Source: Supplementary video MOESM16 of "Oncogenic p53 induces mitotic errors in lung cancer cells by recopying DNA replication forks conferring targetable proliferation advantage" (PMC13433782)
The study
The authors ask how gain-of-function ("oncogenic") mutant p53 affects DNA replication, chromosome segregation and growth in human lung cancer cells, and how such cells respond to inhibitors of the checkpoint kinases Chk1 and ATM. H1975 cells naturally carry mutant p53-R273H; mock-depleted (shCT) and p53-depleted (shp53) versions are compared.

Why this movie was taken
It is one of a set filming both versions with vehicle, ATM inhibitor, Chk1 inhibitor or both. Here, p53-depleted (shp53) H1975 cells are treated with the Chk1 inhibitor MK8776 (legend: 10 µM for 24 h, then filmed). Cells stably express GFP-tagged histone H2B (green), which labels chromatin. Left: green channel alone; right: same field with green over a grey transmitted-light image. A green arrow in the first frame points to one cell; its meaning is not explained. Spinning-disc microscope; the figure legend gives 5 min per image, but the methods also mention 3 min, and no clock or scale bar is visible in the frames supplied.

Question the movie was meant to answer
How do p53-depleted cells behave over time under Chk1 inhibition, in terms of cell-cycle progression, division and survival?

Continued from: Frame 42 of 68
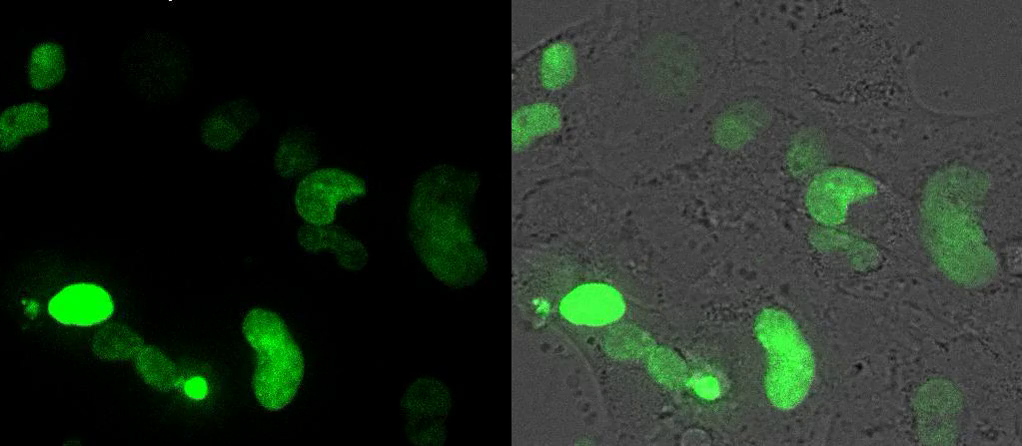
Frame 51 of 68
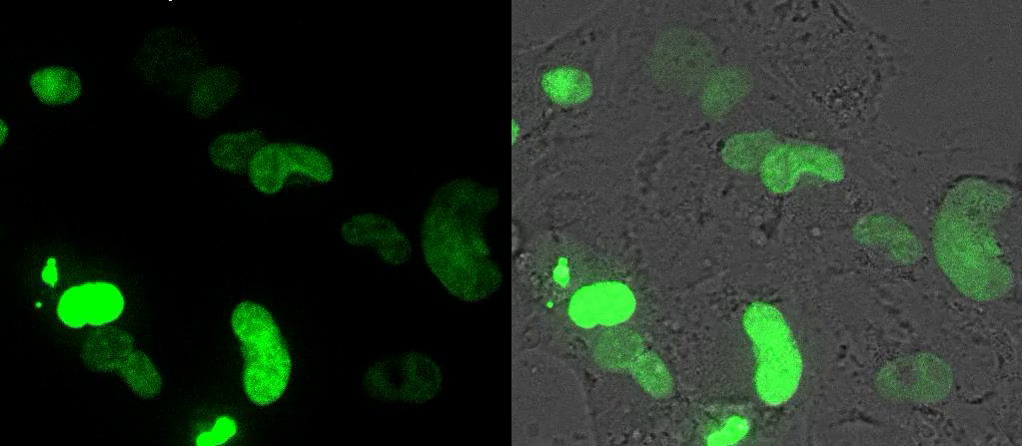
The surviving cells remain migratory and in interphase: over these 27 to 45 minutes none of the tracked nuclei condenses its chromosomes. The two daughters move further apart, one almost leaving view, with no visible bridge. This favours completed separation, though the cytoplasm itself is not labelled.

Another dead or dying cell passes the field edge near the first corpse. Around frames 48 to 50 a small, rounded, dark-rimmed cell comes partly into view holding compact H2B-GFP lumps, then withdraws. It is much smaller than the rounded metaphase cell was, which favours apoptotic shrinkage over mitosis, but most of it stays hidden. A faint H2B-GFP-positive body also drifts across bare substrate until about frame 48, probably an apoptotic fragment. Both arrive from outside, so neither dates a death here.

The first dead cell's chromatin reappears beside the oval nucleus as a compact, budded globule with a small satellite. Digested chromatin should not reassemble, so the corpse most likely had tumbled, been covered or left focus. The oval nucleus gains a notch, from a true indentation or an overlapping fragment hidden by saturation.

The second remnant pulls away from the sister-like pair, making engulfment unlikely. The sisters still travel together, consistent with one binucleate cell or with tethering. The curved nucleus slides over a dim neighbour while its C-shape opens, showing again that its shape is pliable.

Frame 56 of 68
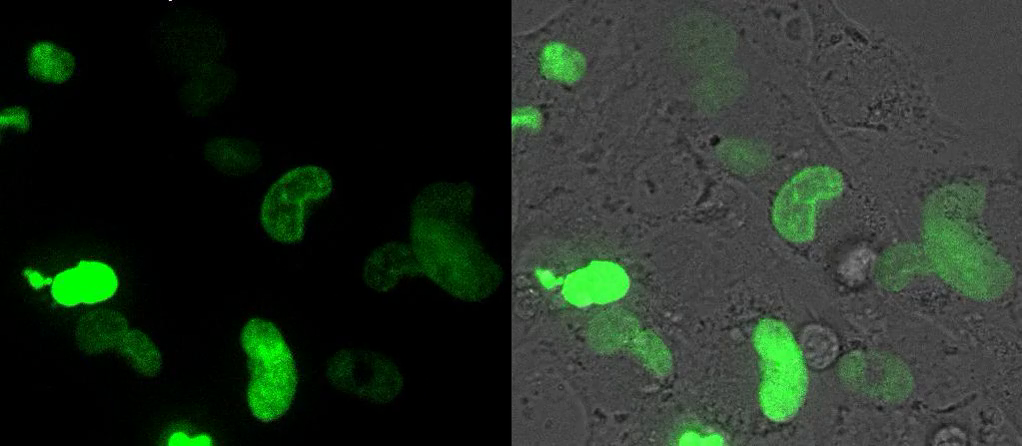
The surviving cells still crawl in interphase, and over these 15 to 25 minutes no nucleus reaches a clear prophase or metaphase. The curved nucleus slides clear of its dim neighbour, bends again and shows a sharper H2B-GFP rim, with bright internal strands around chromatin-poor areas. Envelope folds, nucleoli and peripheral heterochromatin probably explain this, helped by better focus; early prophase is possible, but the nucleus has not rounded up.

Small, round, granular bodies without visible H2B-GFP appear abruptly near the kidney-shaped nucleus and shift between frames. They are probably dead cells or apoptotic bodies drifting in from elsewhere, since no labelled cell here gave rise to them. They cannot be counted as new deaths in this field.

The small lobed nucleus moves against the very large one, probably a neighbour overlapping it. Fragments of the first dead cell's chromatin now lie against the oval nucleus, by contact or perhaps uptake. The sister-like pair stays together, and the daughter near the edge comes back into view, narrow and bright.

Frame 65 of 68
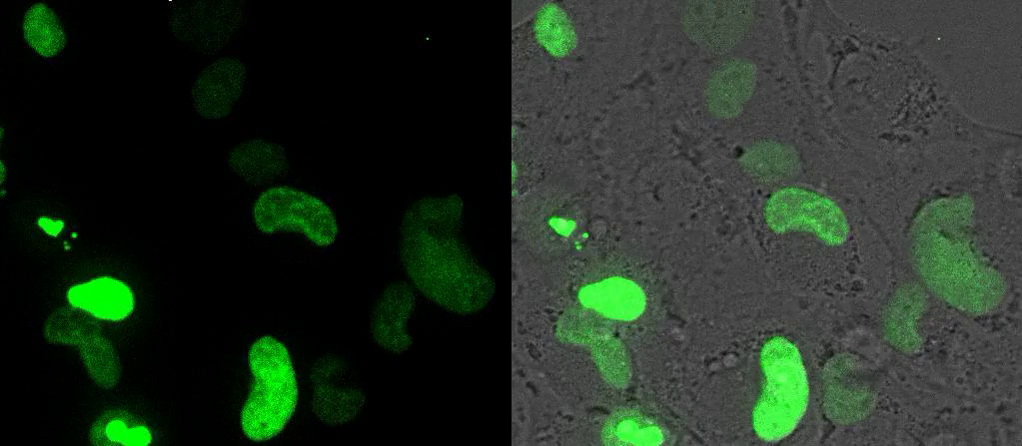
The surviving cells stay in interphase for another 27 to 45 minutes, still crawling and bending their nuclei. The curved nucleus turns and opens into a bean without rounding or condensing, so the early prophase I left open now looks unlikely. The dim nucleus beside the kidney-shaped one goes from a central chromatin-poor hole to a C-shape open at one side. A deep envelope fold probably explains this better than a nucleolus, perhaps with pressure from the unlabelled round bodies passing nearby.

The first dead cell's chromatin cluster and its satellites move clear of the oval nucleus, which argues against the uptake I suggested. The small lobed nucleus also parts from the very large one with no visible bridge, supporting overlap between neighbours. The sister-like pair stays together with a broader junction, consistent with one binucleate cell or a bent, lobed nucleus. The edge daughter shrinks to slivers as it leaves view, so its fate is unknown.

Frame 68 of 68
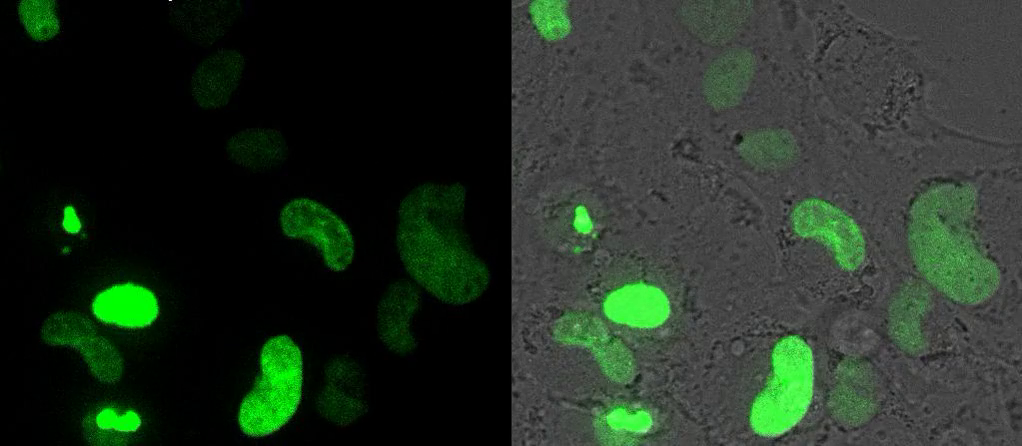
The surviving cells end the movie in interphase, still crawling and reshaping their nuclei over these 9 to 15 minutes, with no chromosome condensation. The oval nucleus loses its tapered end and rounds into a smooth oval as it moves off the sister-like pair, so the taper was probably reversible deformation. The dim C-shaped nucleus lengthens while its gap partly fills in, which supports a changing envelope fold. The sister-like pair now looks like one continuous bent body, favouring a single lobed nucleus, though overlap cannot be excluded.

The dead cells' compact chromatin only turns and changes outline, and dimming satellites fit tumbling or focus drift. The edge daughter has left view.

Across roughly 3.4 to 5.6 hours, one p53-depleted cell divided its nucleus and one died in view. A second death began before filming, and other corpses only drifted past. Chk1 inhibition therefore blocks neither mitosis nor short-term survival in every cell, but one division and one death in a single field cannot show what the drug or p53 loss caused.

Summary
These H1975 cells, depleted of mutant p53-R273H, were filmed under Chk1 inhibition. Chk1 normally stabilises replication forks and delays Cdk1 activation until DNA is copied. H2B-GFP shows chromatin state, not damage or replication.

Most cells stayed in interphase, crawling past each other and bending their nuclei. The first arrowed cell contracted and lost about 40% of its nuclear area by frame 3 (6–10 min). Its chromatin collapsed into smooth globules by frame 4 (9–15 min) and a ball by frame 6 (15–25 min), most likely apoptosis. From frame 6 its body blebbed, then ballooned and filled with an H2B-GFP haze by frames 12–13 (33–60 min), suggesting progression toward secondary necrosis. Its remnants persisted to the end. Another cell was already dying at frame 1, and other dead bodies drifted through later, including a small rounded cell with compact chromatin at the edge (frames 48–50).

A second arrowed cell, at the field edge, showed probable prophase at frame 23 (66–110 min), a metaphase plate by frames 27–28 (78–135 min), a separated chromatin set by frame 29 (84–140 min) and both masses at frame 30 (87–145 min). These decondensed into two interphase nuclei of similar size and H2B-GFP content by frame 37 (108–180 min) and drifted apart. No other clear mitosis was seen before the movie ended at 3.4–5.6 h.

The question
The movie answers this partly. Under Chk1 inhibition, p53-depleted cells can still complete nuclear division: one went from probable prophase to separated chromatin in about 18–30 min (frames 23–29), with no visible bridge afterwards. From the last intact nucleus to segregated chromatin took four frame intervals, against three to four for three cells in the matched vehicle movie (if filmed at the same rate), so this mitosis was not obviously delayed. Cytokinesis was not directly seen. Another cell died (frames 3–6), probably by apoptosis, from interphase or after an abortive mitotic entry. Most others survived in interphase to frame 68.

The other movies give context, one field each. The p53-depleted vehicle field shows four arrowed divisions in its first 29 frames, so division looks rarer with the inhibitor. The mock-depleted field under Chk1 inhibitor shows no division, a persistently multilobed nucleus and many dead bodies, so p53-depleted cells may tolerate the drug better. These counts are too small to give rates or prove either effect.

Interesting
1. The first arrowed cell contracted and compacted its chromatin just before collapse (frames 1–6), then ballooned. It may have died during early, perhaps premature, mitosis, or directly from interphase. Confidence in death is high, in its route low. Live imaging with a caspase reporter, a PCNA replication marker and a cyclin B1 or envelope marker would separate these; a permeability dye would test secondary necrosis.

2. Two small sister-like nuclei stayed associated throughout, sometimes joined by an H2B-GFP-positive neck, and ended looking like one bent body. This could be a chromatin bridge, a binucleate cell or one lobed nucleus; confidence is low. Membrane and lamin labels with z-stacks, plus staining for ultrafine bridges (PICH), would help.

3. One nucleus has about twice the projected area of the curved one and more than that of most neighbours (whole by frame 42), while the curved one bends deeply and reopens. The first suggests polyploidy (moderate confidence, since flattening also enlarges area), the second a pliable lamina (moderate to low). DNA content or chromosome FISH would test ploidy; lamin A/C staining and confined migration would test pliability.

